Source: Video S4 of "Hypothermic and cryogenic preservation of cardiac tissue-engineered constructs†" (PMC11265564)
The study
The authors build heart-tissue constructs from 90% human iPSC-derived cardiomyocytes and 10% human fetal cardiac fibroblasts in a gelatin-collagen hydrogel, supported by a hexagonal polycaprolactone fibre scaffold (hexagon side 400 µm by design). They store constructs cold or frozen for three days, rewarm them and test the cells and materials.

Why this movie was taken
It belongs to the beating-rate recordings. If it is S4, the construct was cultured for 7 days, dipped in freezing medium into a −80 °C bath, kept at −150 °C, thawed at 37 °C and cultured for about 4 more days. Single-panel colour bright-field view, no fluorescent marker; filmed with a camera on a microscope over a 37 °C base plate. Such videos last about 20 s; no clock or scale bar is visible in the frames supplied.

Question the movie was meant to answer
Do the cells in this construct contract, and if so where, how often and with what coordination across the field?

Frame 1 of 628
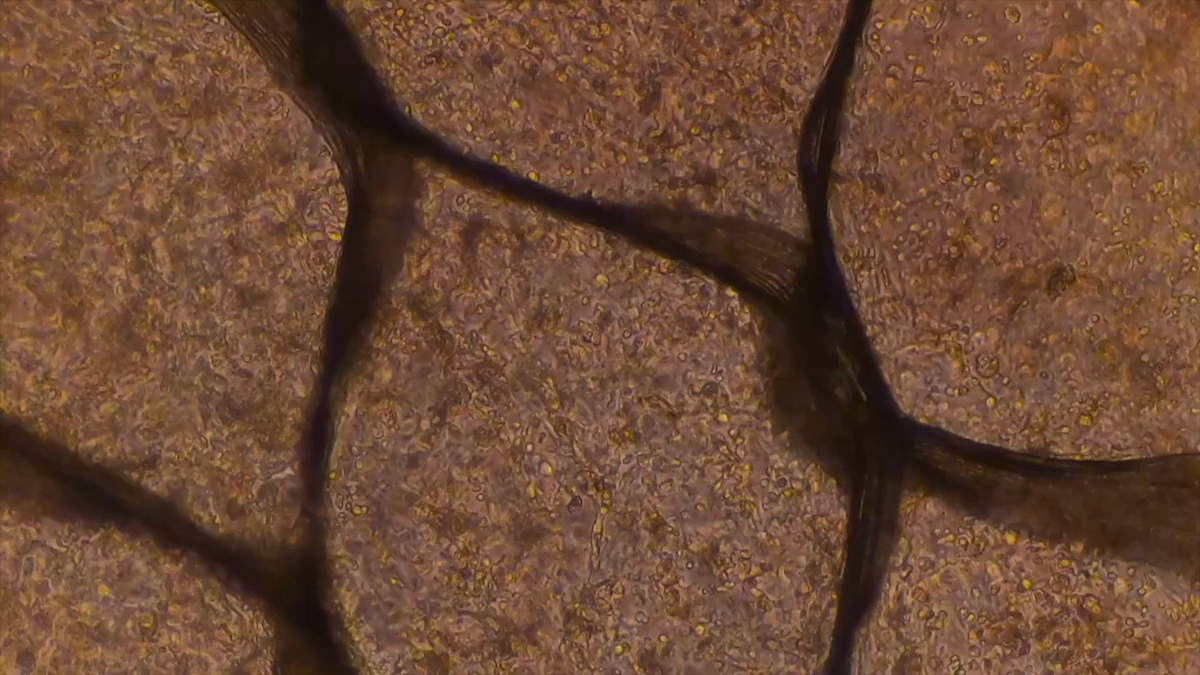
Human iPSC-derived cardiomyocytes, seeded with about one fibroblast for every nine, fill the hexagonal cells of a polycaprolactone mesh and are held there by a gelatin-collagen gel. The mesh shows as dark, opaque walls of stacked fibres, some fanned out where a wall leans. Within each hexagon the cells are packed at many depths, and many look rounded and refractile, while others look more elongated. Without a label, cardiomyocytes cannot be told from fibroblasts, nor living cells from dead ones or debris.

In such tissue, immature cardiomyocytes typically depolarise spontaneously. Calcium entry triggers release from the sarcoplasmic reticulum, sarcomeres shorten, and gap junctions pass the excitation to neighbours. Fibroblasts remodel the matrix that transmits the pull. Freezing can rupture membranes, break junctions and disturb calcium handling, so if this is the thawed construct, coordinated beating would show that excitation, contraction and coupling had survived or recovered; if it is the unpreserved one, it gives a baseline.

The gel spans the hexagons in view without an obvious tear, and cells occupy all of them. Structure is therefore largely in place, but one still frame cannot show whether any cell contracts. Rhythmic displacement of cells, and perhaps of the walls, would be the evidence.

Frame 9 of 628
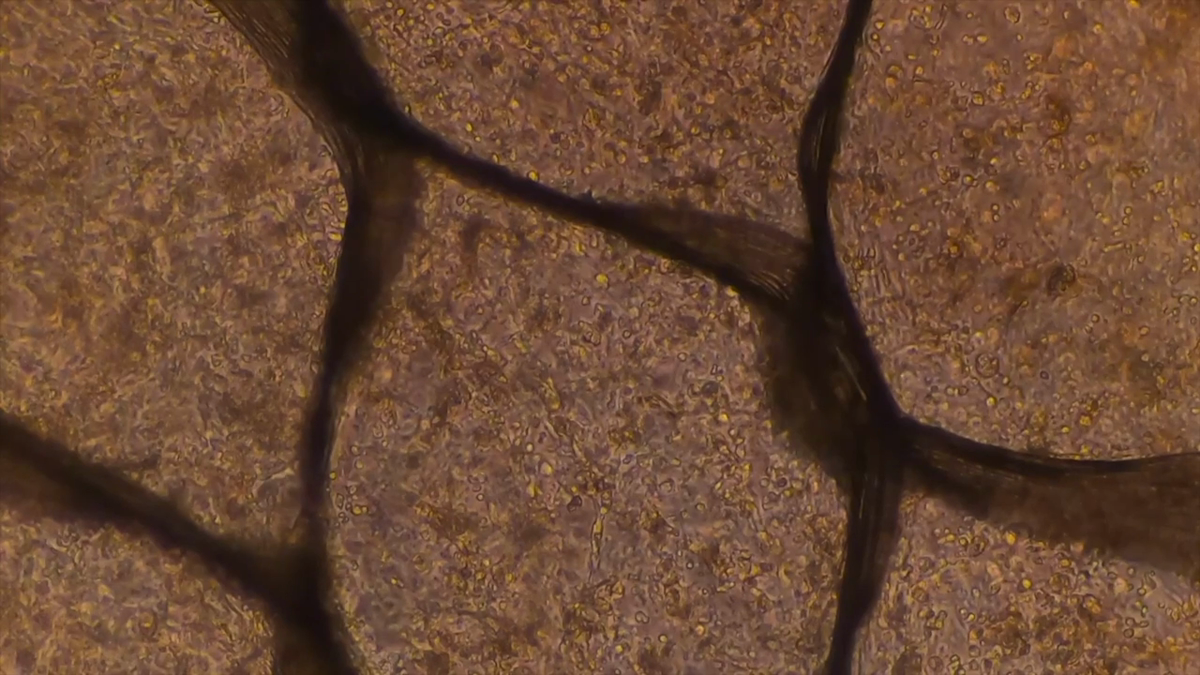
The cardiomyocytes show no clear contraction over this interval. Cells beside the fibre walls and in the open hexagons keep their positions, and the walls do not bend measurably. The whole field dims by about one part in a hundred and its cell texture softens slightly everywhere at once. Walls and cells in every hexagon change together without shifting, so this is more likely the camera and video compression settling than sarcomere shortening.

If the movie lasts about 20 s, these eight frames cover only about a quarter of a second. In isolated human iPSC-derived cardiomyocytes, spontaneous beats came about one to five seconds apart (PMC3984432), so the tissue could simply be between beats, with cytosolic calcium low and the pacemaking cells drifting toward threshold. Weak twitches held back by the gel and mesh, or an absence of beating, would look the same. This pause therefore says nothing yet about viability or coupling.

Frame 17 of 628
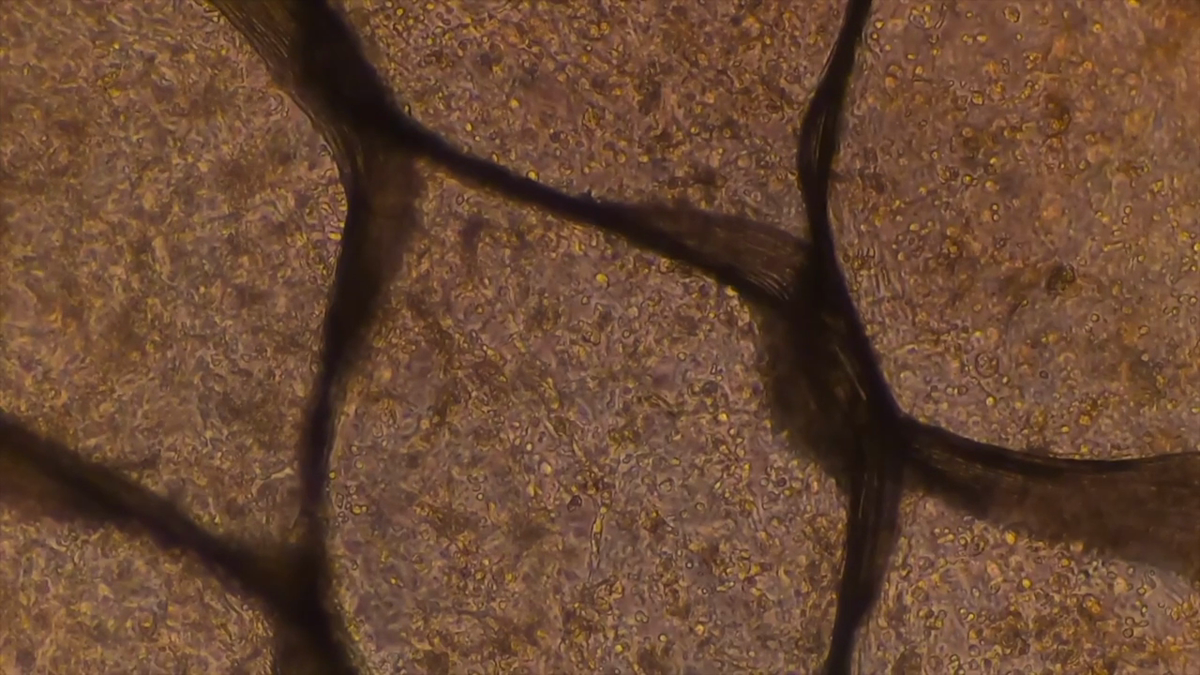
The cardiomyocytes still show no resolvable contraction. In the hexagon beside the wall junction, a dark cell cluster and a large rounded cell keep their places relative to their neighbours and to the fibre wall. Any offset is too small to separate from image jitter. Cells in the other hexagons hold position too, and the walls keep their curvature.

If the recording lasts about 20 s, the tissue has now been watched for only about half a second. A twitch shared through gap junctions and transmitted by the gel should draw groups of cells together and then release them, and no such sequence appears. The myocytes are probably either in diastole, with sarcomeres relaxed, or quiescent. Electrical activity or calcium transients too weak to move the gel would be invisible without a reporter, so this stillness does not yet show that excitation or coupling has failed.

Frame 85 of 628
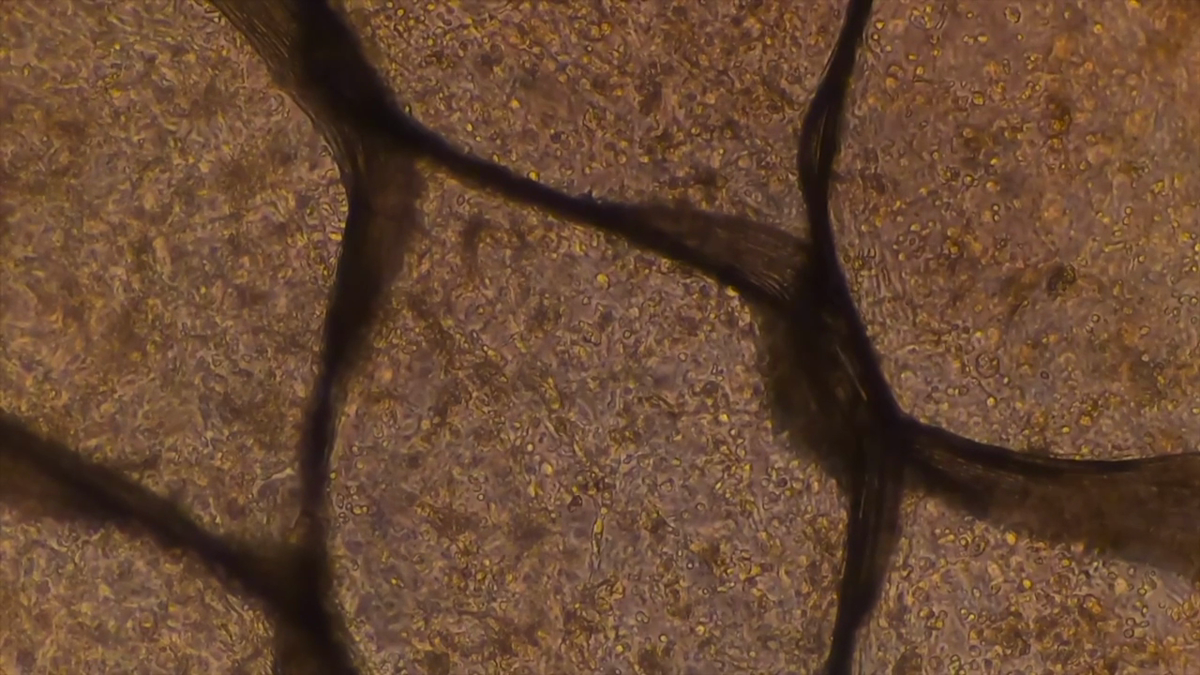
A small patch of cells probably contracts twice while the rest of the tissue stays still. In the hexagon on the far side of the broad, leaning wall, cells well away from the fibres are tugged by a few tenths of a micrometre and released, peaking near frames 27 and 59. The large rounded cell in the hexagon across that wall makes a similar but less certain shift near frame 37. The central hexagon shows no shared pull and release, and the polycaprolactone walls hold their curve.

If the movie lasts about 20 s, the two tugs are about 1 s apart, and the tissue has been followed for nearly 3 s. That spacing suits spontaneous pacemaking in human iPSC-derived cardiomyocytes, in which calcium release would drive sarcomere shortening in a few cells. The motion is small enough for the eye to miss, and two events could still be chance, so repetition is needed. Strong, field-wide beating is already unlikely, which would mean that excitation here either stays local or does not generate enough force to move more of the gel.

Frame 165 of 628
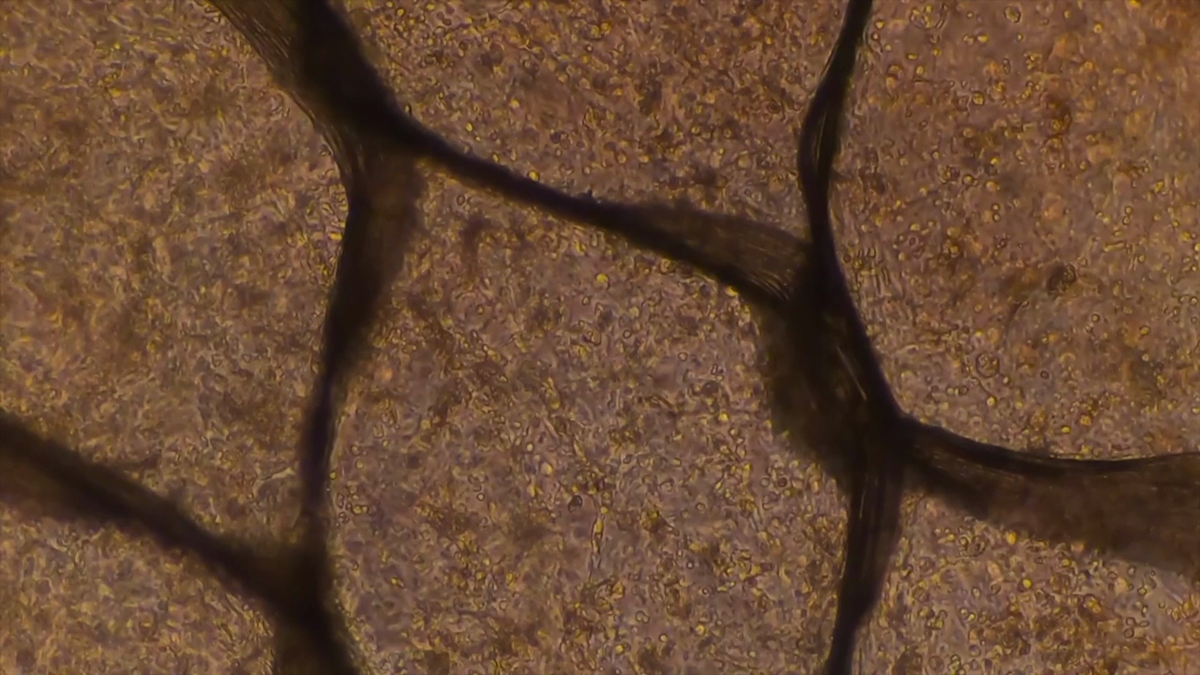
The small patch beyond the broad, leaning wall keeps beating. Its cells are tugged and released near frames 91, 127 and 159, again by only a few tenths of a micrometre and about 1 s apart if the movie lasts 20 s. The repeat at a steady interval makes spontaneous contraction much more likely than image noise. The large rounded cell across the wall moves less distinctly, near frames 87 and 155.

The neighbours do not join in. In the central hexagon, the slender elongated cell keeps its length and its distance from the dark cell next to it, the rounded cell near the upper wall stays put, and the fibre walls hold their curvature. A few excitable myocytes therefore probably fire and shorten, while the surrounding cells rest, are not coupled to them, or shorten too weakly to resolve. This does not implicate freezing, because an unpreserved construct could also beat in patches and the construct's identity is not labelled.

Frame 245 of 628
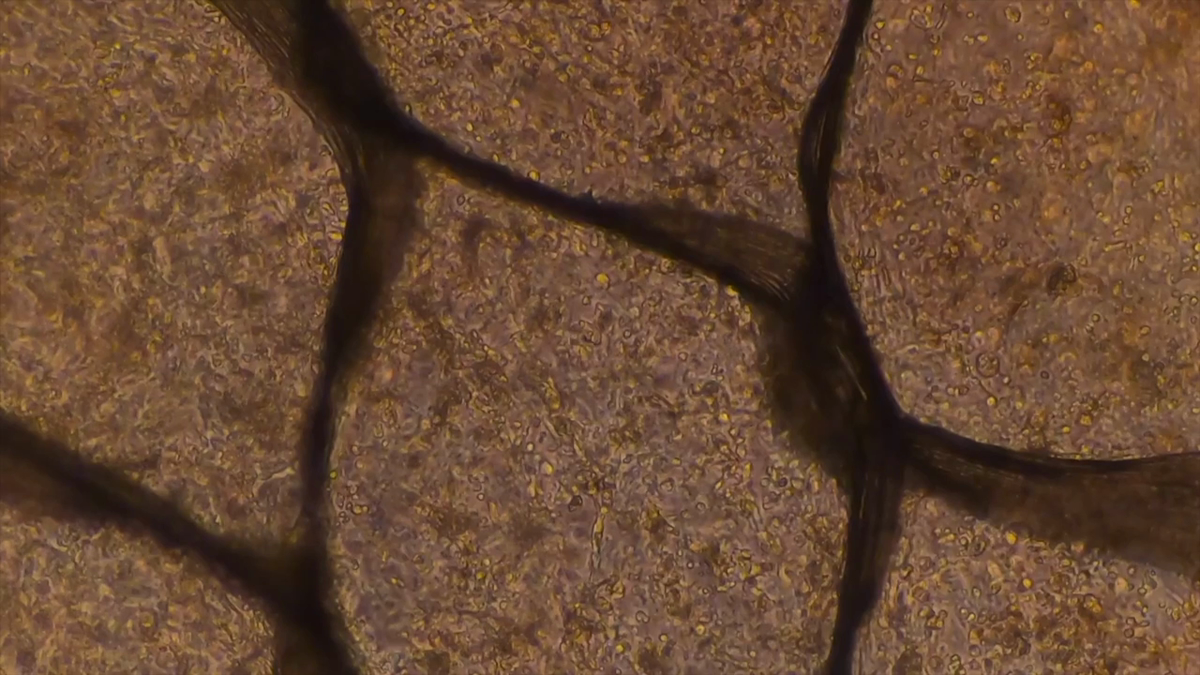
Two small sites now beat at nearly the same time, while the central hexagon stays quiet. The patch beyond the leaning wall is tugged near frames 191 and 219, and the large rounded cell across the wall shifts near frames 191 and 223. Such near-coincidence could mean that excitation passes between them, or that two independent pacemakers have drifted into step. They lie roughly 300 µm apart with a polycaprolactone wall between, so chance alignment is at least as plausible.

In the central hexagon, the slender cell keeps its length and its gap to the dark cell beside it, and the rounded cell near the upper wall stays the same distance from the fibres. If the movie lasts about 20 s, the tissue has been followed for nearly 8 s, long enough for several beats at this pace, so quiet cells are not merely between beats of a shared rhythm. They are quiescent, slower, or too weak to move the gel. The field slides slowly together with its walls, which is stage drift and not gel being pulled inward.

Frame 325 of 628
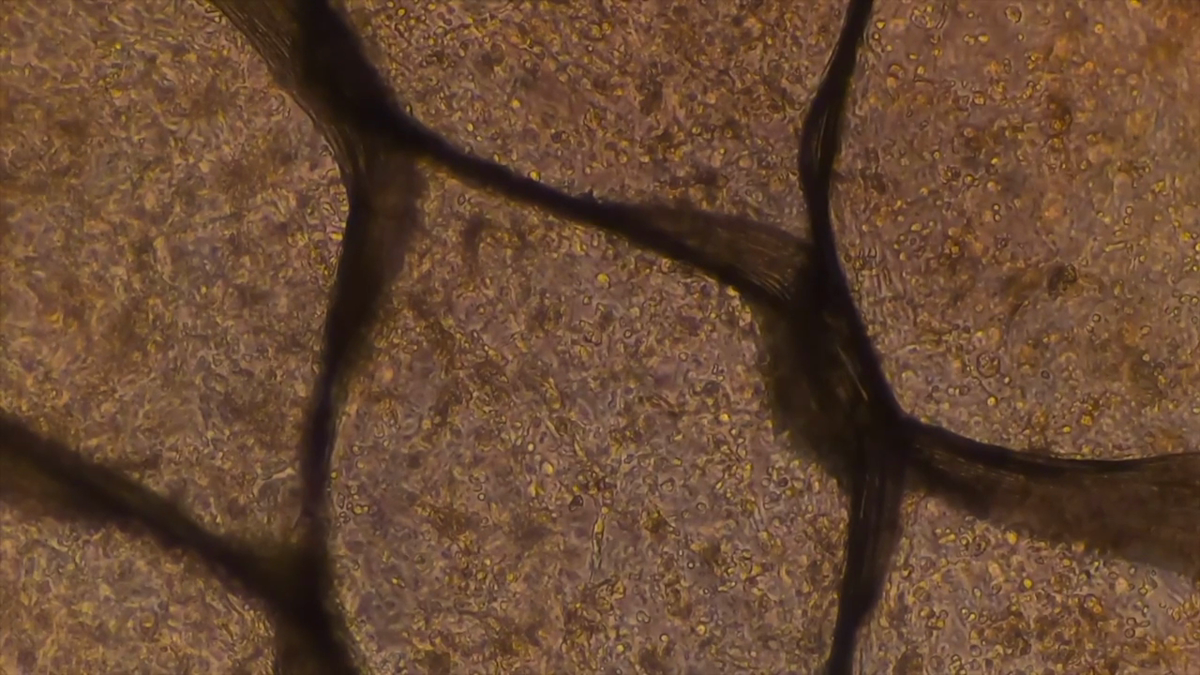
The two beating sites begin to fall out of step. The patch beyond the leaning wall is tugged near frames 253, 287 and 319, while the large rounded cell moves near frames 259 and 299, so its lag grows from about 0.2 s to about 0.4 s if the movie lasts 20 s. A fixed conduction delay through gap junctions would keep the lag constant, so a growing lag points to separate pacemakers with slightly different rates. Both move by only a few tenths of a micrometre, and the rounded cell's single beats remain close to image jitter.

At the junction where the polycaprolactone walls meet, the rounded, refractile cell just below the fanned fibres keeps its distance from them. Cells in the middle of the central hexagon, where the fibres should restrain the gel least, are equally still. Stiff walls alone are therefore an unlikely reason for the quiet cells, although the gel itself could absorb weak shortening. Fibroblasts typically compact gels over hours to days, so this stillness says little about their activity.

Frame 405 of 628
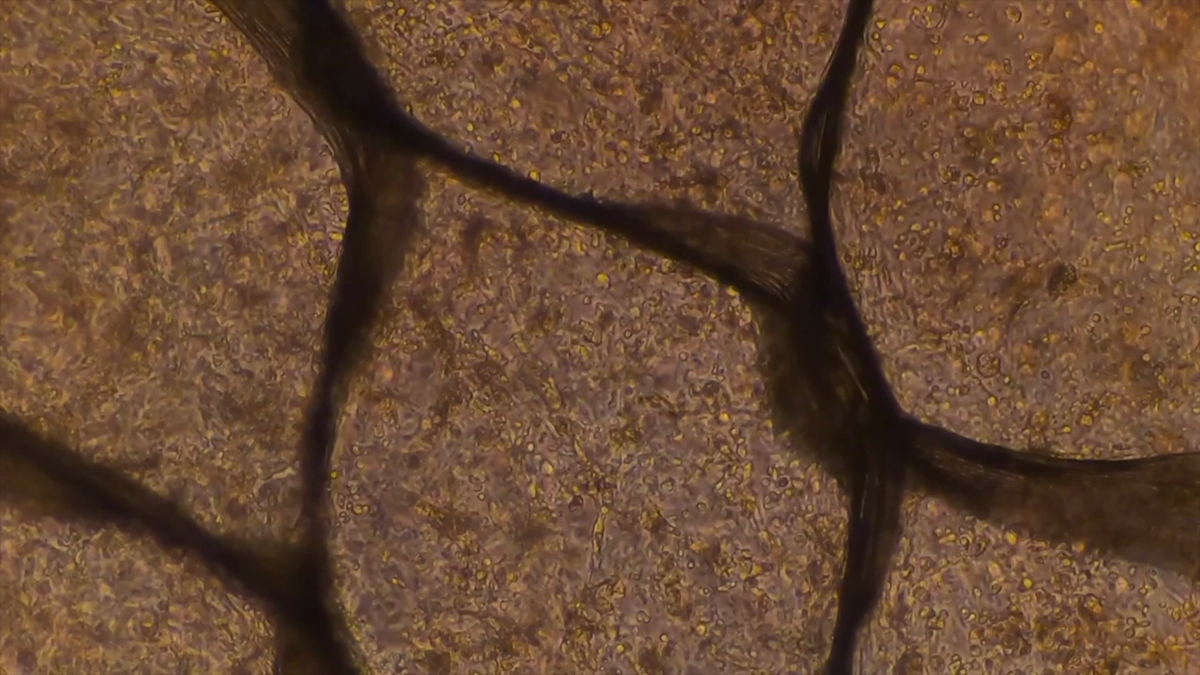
The beating sites are now clearly out of step. The patch beyond the leaning wall is tugged near frames 353 and 385, about a second apart if the movie lasts 20 s, but the large rounded cell across the wall is displaced near frame 373, more than half a cycle after the patch's preceding beat. Two sites that seemed to beat together earlier have thus slid apart, as expected of independent pacemakers without effective coupling through the gel or across the wall.

In the central hexagon, the slender cell, the dark cell beside it and the rounded cell near the upper wall keep their mutual spacing to within image jitter, and the fibre walls keep their curvature. The weak tugs do not reach these cells, so the force is dissipated in the gel within several tens of micrometres. Regions outside the view could still beat. Pacemaking in cardiomyocytes slows with cooling, but a rhythm near once a second argues against a strongly chilled construct.

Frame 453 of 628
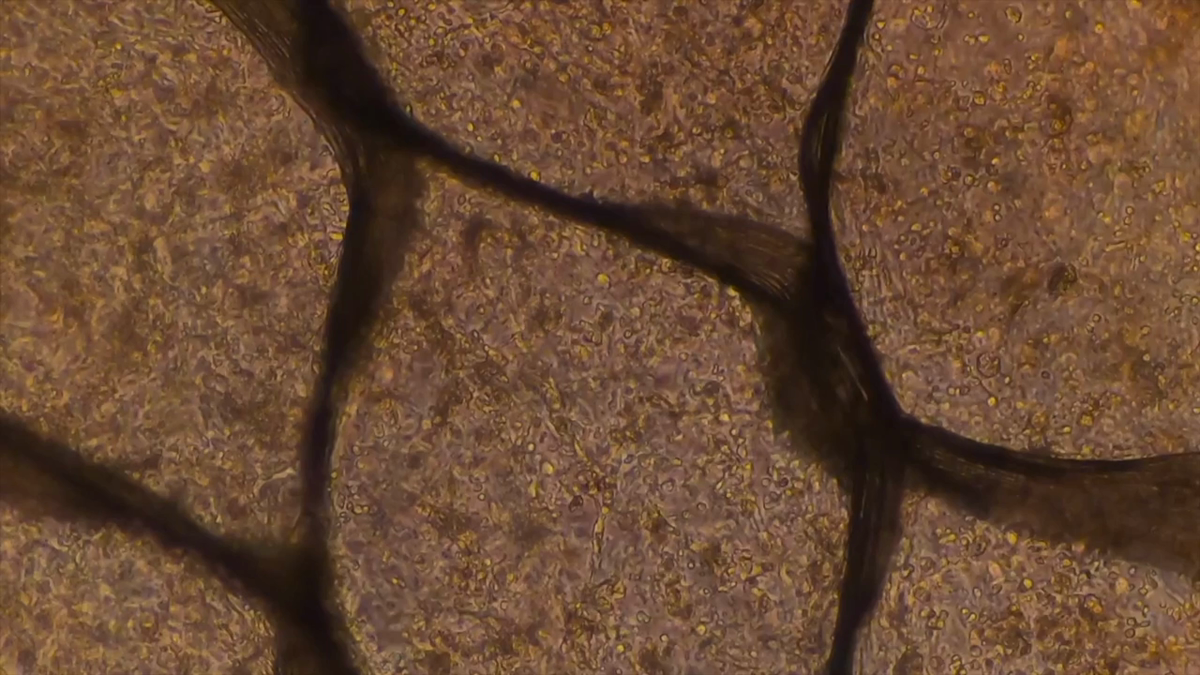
The small patch beyond the broad, leaning wall contracts again near frames 415 and 449, holding its pace of about one beat per second if the movie lasts 20 s. The large rounded cell across the wall shifts near frame 409, out of step with the patch. The wall separates the two sites and does not visibly bend, so neither compartment's pull is strong enough to be passed through it.

The dark cluster near the rounded cell, and most cells in both hexagons, show no such tug. Beating is therefore confined to a few cells or small clusters within a largely quiet field. The patch's steady rhythm over some 14 s suggests a working pacemaking cycle of membrane depolarisation, calcium release and sarcomere shortening in at least those cells. What limits the others, from pacemaker firing to force production, cannot be told from movement alone.

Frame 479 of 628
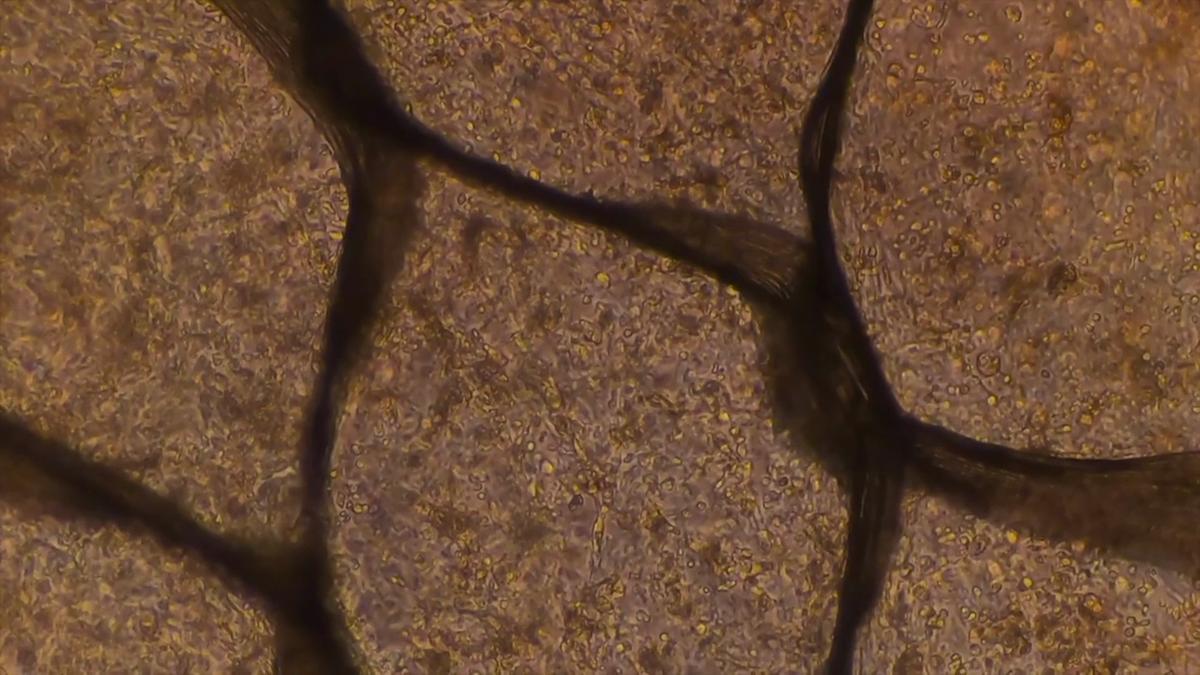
The patch beyond the leaning wall reaches another contraction near frame 479, at the end of the interval and about a second after its last. Elsewhere the cardiomyocytes show no resolvable shortening. The dark cluster and the small cells bordering the broad, leaning wall keep their spacing, and the fibre walls do not bend.

In the last two frames the whole field, walls included, jumps by a little under a micrometre in one direction. Contracting cells should draw their neighbours inward and move soft gel more than stiff fibres, whereas here everything shifts almost as one, so a bump to the stage or camera is more likely.

If the movie lasts about 20 s, this stretch covers only about 0.8 s. A pause between beats could easily span it at other sites, so their silence here adds little.

